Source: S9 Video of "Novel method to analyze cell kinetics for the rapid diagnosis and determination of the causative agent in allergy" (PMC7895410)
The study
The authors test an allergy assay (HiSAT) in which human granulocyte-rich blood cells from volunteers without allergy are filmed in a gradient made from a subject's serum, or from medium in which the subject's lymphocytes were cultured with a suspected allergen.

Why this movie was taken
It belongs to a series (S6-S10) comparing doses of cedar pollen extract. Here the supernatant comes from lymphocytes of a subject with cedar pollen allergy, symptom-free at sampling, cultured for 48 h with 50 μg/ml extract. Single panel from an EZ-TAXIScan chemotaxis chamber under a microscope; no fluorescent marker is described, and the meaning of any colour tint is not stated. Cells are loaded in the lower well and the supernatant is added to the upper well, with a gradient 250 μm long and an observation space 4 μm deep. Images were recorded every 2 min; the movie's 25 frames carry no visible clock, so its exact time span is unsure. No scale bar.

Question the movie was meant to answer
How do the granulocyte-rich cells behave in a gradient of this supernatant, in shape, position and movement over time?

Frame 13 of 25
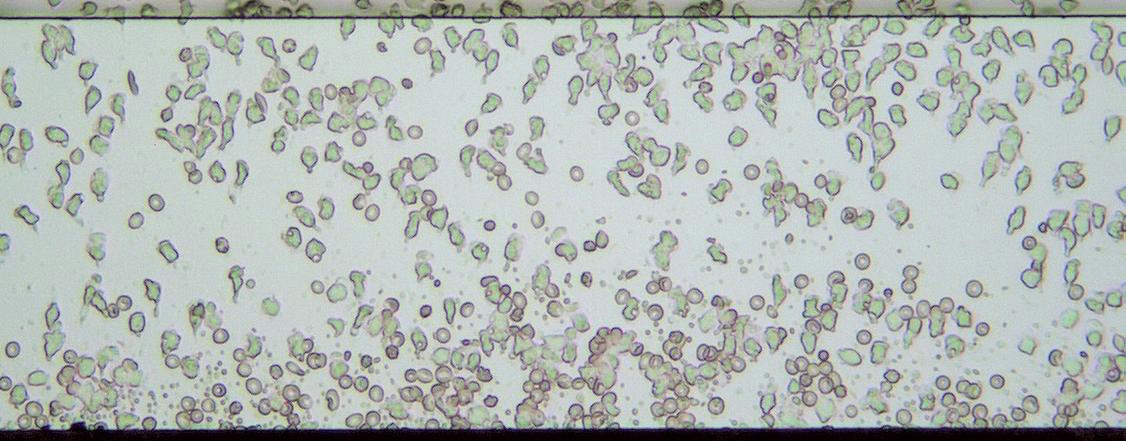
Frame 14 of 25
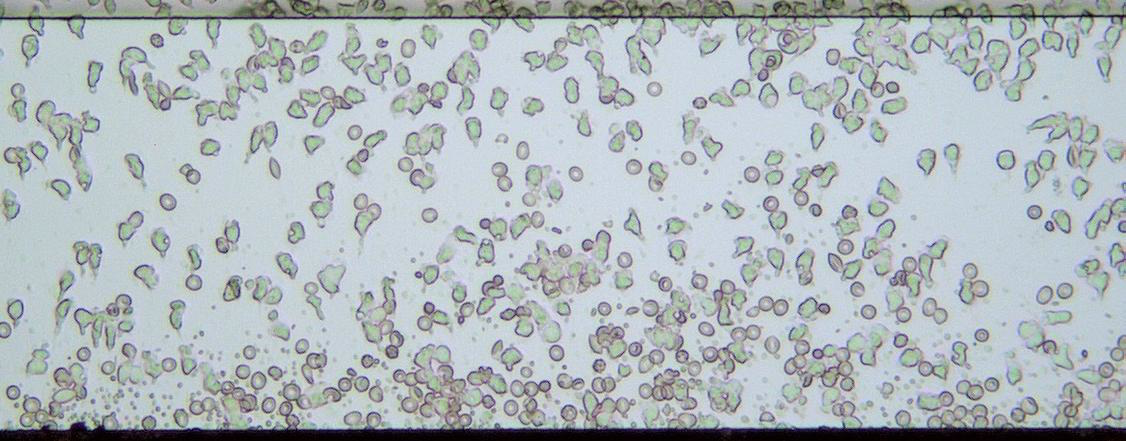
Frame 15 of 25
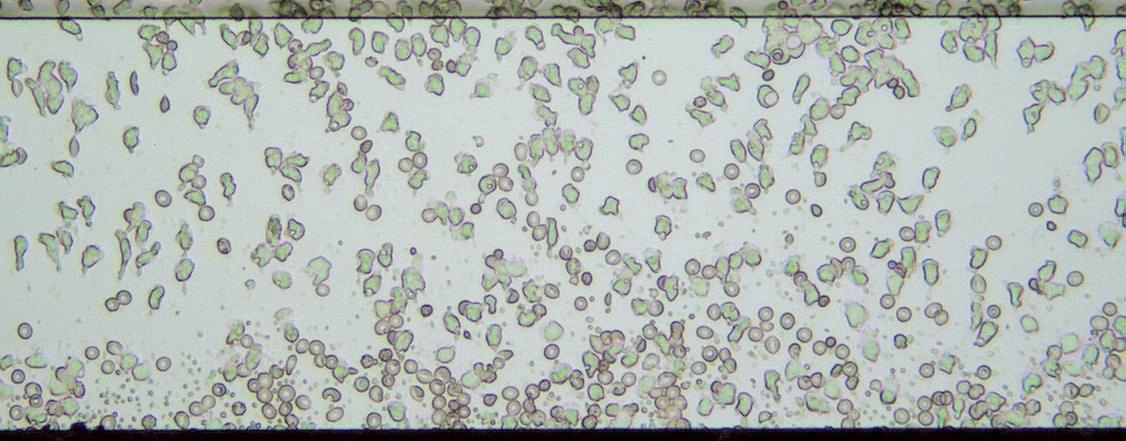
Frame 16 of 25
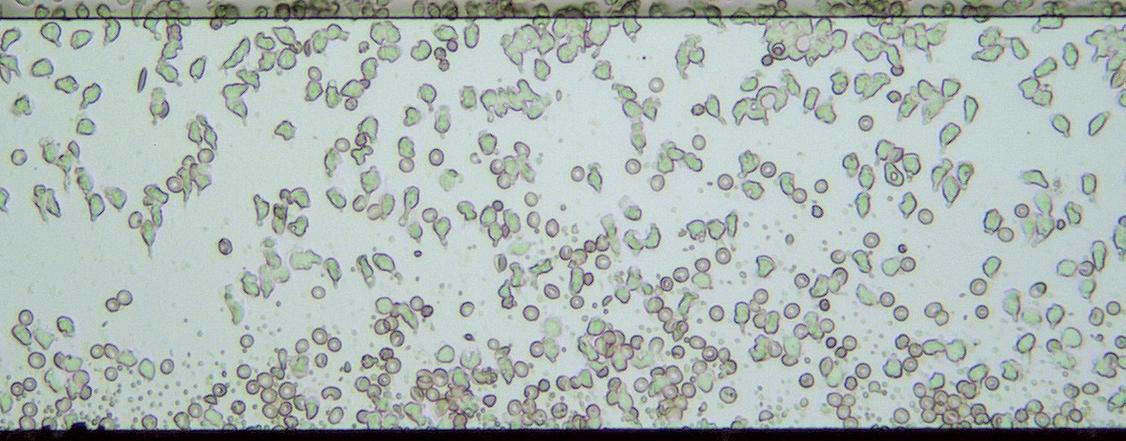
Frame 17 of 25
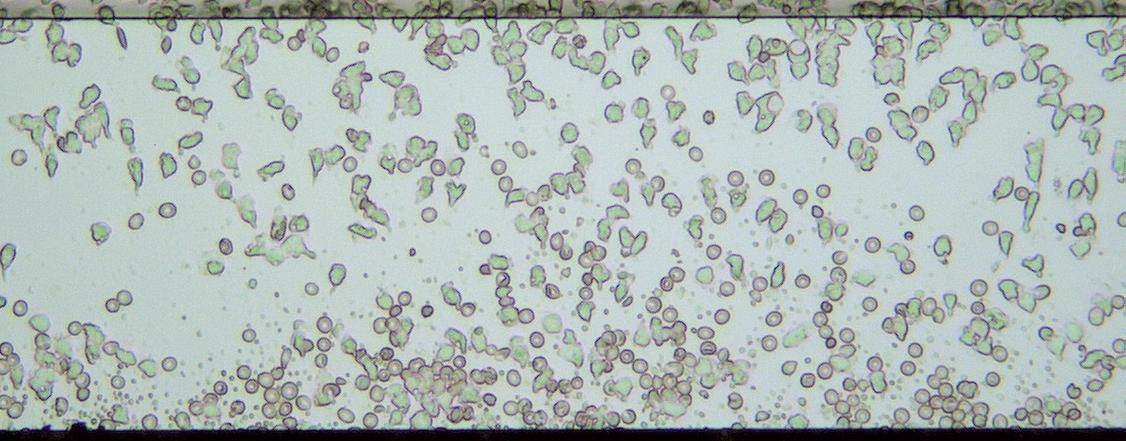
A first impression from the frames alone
Granulocytes appear to engulf red cells, and one with a very large vacuole stops migrating and rounds up. Seen: dark bodies of red-cell size lie within granulocyte outlines (frame 13), and one sits inside a sharp clear ring (frames 14-16). A neighbour shows a large pale vacuole from frame 14, stays within a few micrometres while others crawl past, and by frames 18-19 is round with its cytoplasm pressed into a thin crescent. Known: neutrophils can ingest opsonised red cells. Inference: a migrating chemotaxis sensor is diverted into phagocytosis, and a load nearly its own size costs it polarity. This would also bias an assay that counts cells crossing. Overlap, fluid uptake or a dying vacuolated cell could look similar.

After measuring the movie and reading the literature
Migrating white cells appear to swallow red cells
In an allergy test that films white blood cells crawling toward a sample, three cells appear to hold swallowed red cells, and in a sister film from a non-allergic subject many more do so while untouched red cells fade and vanish.

What could not be tested comes first. These are transmitted-light films at 2-min intervals, so no optical section, dye, receptor block or blood typing backs the reading, and the one attempt to compare loaded with unloaded speed failed.

The first reader saw red-cell-like bodies inside granulocytes in S9 and one cell rounded around a huge vacuole. Both are in the pixels. Three neighbouring cells each hold a dark body, one in a sharp clear ring; in two of the three a pale vacuole then takes its place. The bodies absorb broadly like free red cells, although one is paler and granulocyte cytoplasm was not measured for comparison. The simplest reading is swallowing followed by loss of haemoglobin. Cells were linked by position, so the sequence is inferred.

The claim that load costs polarity rests on one cell. It moved about 6 um in five intervals while typical cells moved 9.7 um in one. But its vacuole kept growing after the dark body had gone, then shrank to a pit in frames 20-22. The rounding was temporary and its cause is unknown.

Of five other films opened, one, S10, shows the behaviour clearly. Granulocytes gather red cells, enclose them and later hold pale vacuoles: at least 8 such cells in one crop and 4 in another at frame 18, by eye. In a crop with no granulocytes, red cells fell 16, 15, 8, 5, 1, 0 over frames 1-6, some becoming small and smooth and one caught as a ghost. The automated count agrees, and S9, S8 and S6 show no such early loss. In the crops of S6 and S8 examined, red cells were pushed or dragged.

Antibody and complement in another person's sample would explain both lysis and uptake, but this is inference; a hypotonic or toxic sample remains possible. The nearest opened paper shows antibody with complement driving red-cell uptake by human monocytes, yet most plasmas and sera it tested did not do so.

The source paper does not mention red cells or phagocytosis, and Fig 4 plots movement only. That feeding lowers S10's mobility score is not shown, and the evidence leans against it: S6 was as slow, the Fig 4 panel shows low migration without evident lysis, and the three loaded steps detected were not slower. What is left is a known process, visible in two films of a chemotaxis assay where it went unremarked.

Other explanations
1. Overlap of a red cell above or below (20% for S9 bodies): fits patches in frame 13; against, the closed ring in B and body-then-vacuole in A and C.
2. Macropinocytosis or osmotic vacuolation unrelated to red cells (25% for A's vacuole): for, it grew after the body had gone, to red-cell size or more; against, bodies precede vacuoles in 2 of 3 cells and some S10 vacuoles hold remnants.
3. Dying vacuolated cell (5%): against, the vacuole shrank in 20-22.
4. Uptake of a ghost that had already lysed (10%): possible for pale vacuoles; dark bodies argue that unlysed cells were taken too.
5. For the S10 lysis, hypotonic or toxic sample (30%): S9 had the same nominal extract dose without early lysis and granulocytes crawled in S10, but osmolality is not given in the passages read. Horse serum, shared by all cultures, would not alone explain S10 against S9. A different cell donor or batch is not excluded.

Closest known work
Nearest opened: PMC7257204. Anti-A IgM/IgG plus complement C3 drives uptake of A1 red cells by human monocytes. Same: sensitised red cells eaten by blood phagocytes. Differs: monocytes, flow cytometry, known antibody; no migration or film. It also counts against an easy ABO reading: 12 of 12 selected donor plasmas and 8 of 10 patient sera gave no significant uptake. Left as new: the filmed sequence in migrating granulocytes inside a chemotaxis assay, unremarked by its authors.
Openings only: PMC9834606 (neutrophils containing red cells, cold agglutinin disease, smear) and PMC6745341 (erythrophagocytosis in newborn blood with maternal anti-C/anti-D, smear); PMC9231086 (ABO antibody measured by complement lysis); PMC9630475 (EZ-TAXIScan, H. pylori-infected neutrophils, impaired chemotaxis), a check.

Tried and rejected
Loaded against unloaded speed: the vacuole detector missed vacuoles plainly visible in S9 frame 18 and S10 frame 20, so its zeros are void. Its 3 S10 "loaded" steps had a median of 8.8 um against 3.6 um for 294 others, opposite to the load-slows reading; too few and too unreliable to use. Pooled steps (S9 9.7, S8 8.2, S1 8.6, S2 9.1, S6 3.9, S10 3.6 um) are kept, with the caveat that undetected loaded cells sit in the unloaded group.
Front position by green area: dominated by tint shifts and red-cell signal, not used.
Free red-cell survival: the green gate left only 9 of 26 S10 upper-band cells scorable in frame 1, and displaced cells count as lost after granulocytes arrive; used only before arrival and checked by eye in a check. S2 had too few scorable cells. 
Free red-cell absorbance, frame 16: the darkest-pixel search landed on body B, so only patch means are quoted.
Dose dependence of ingestion: not counted, no claim.

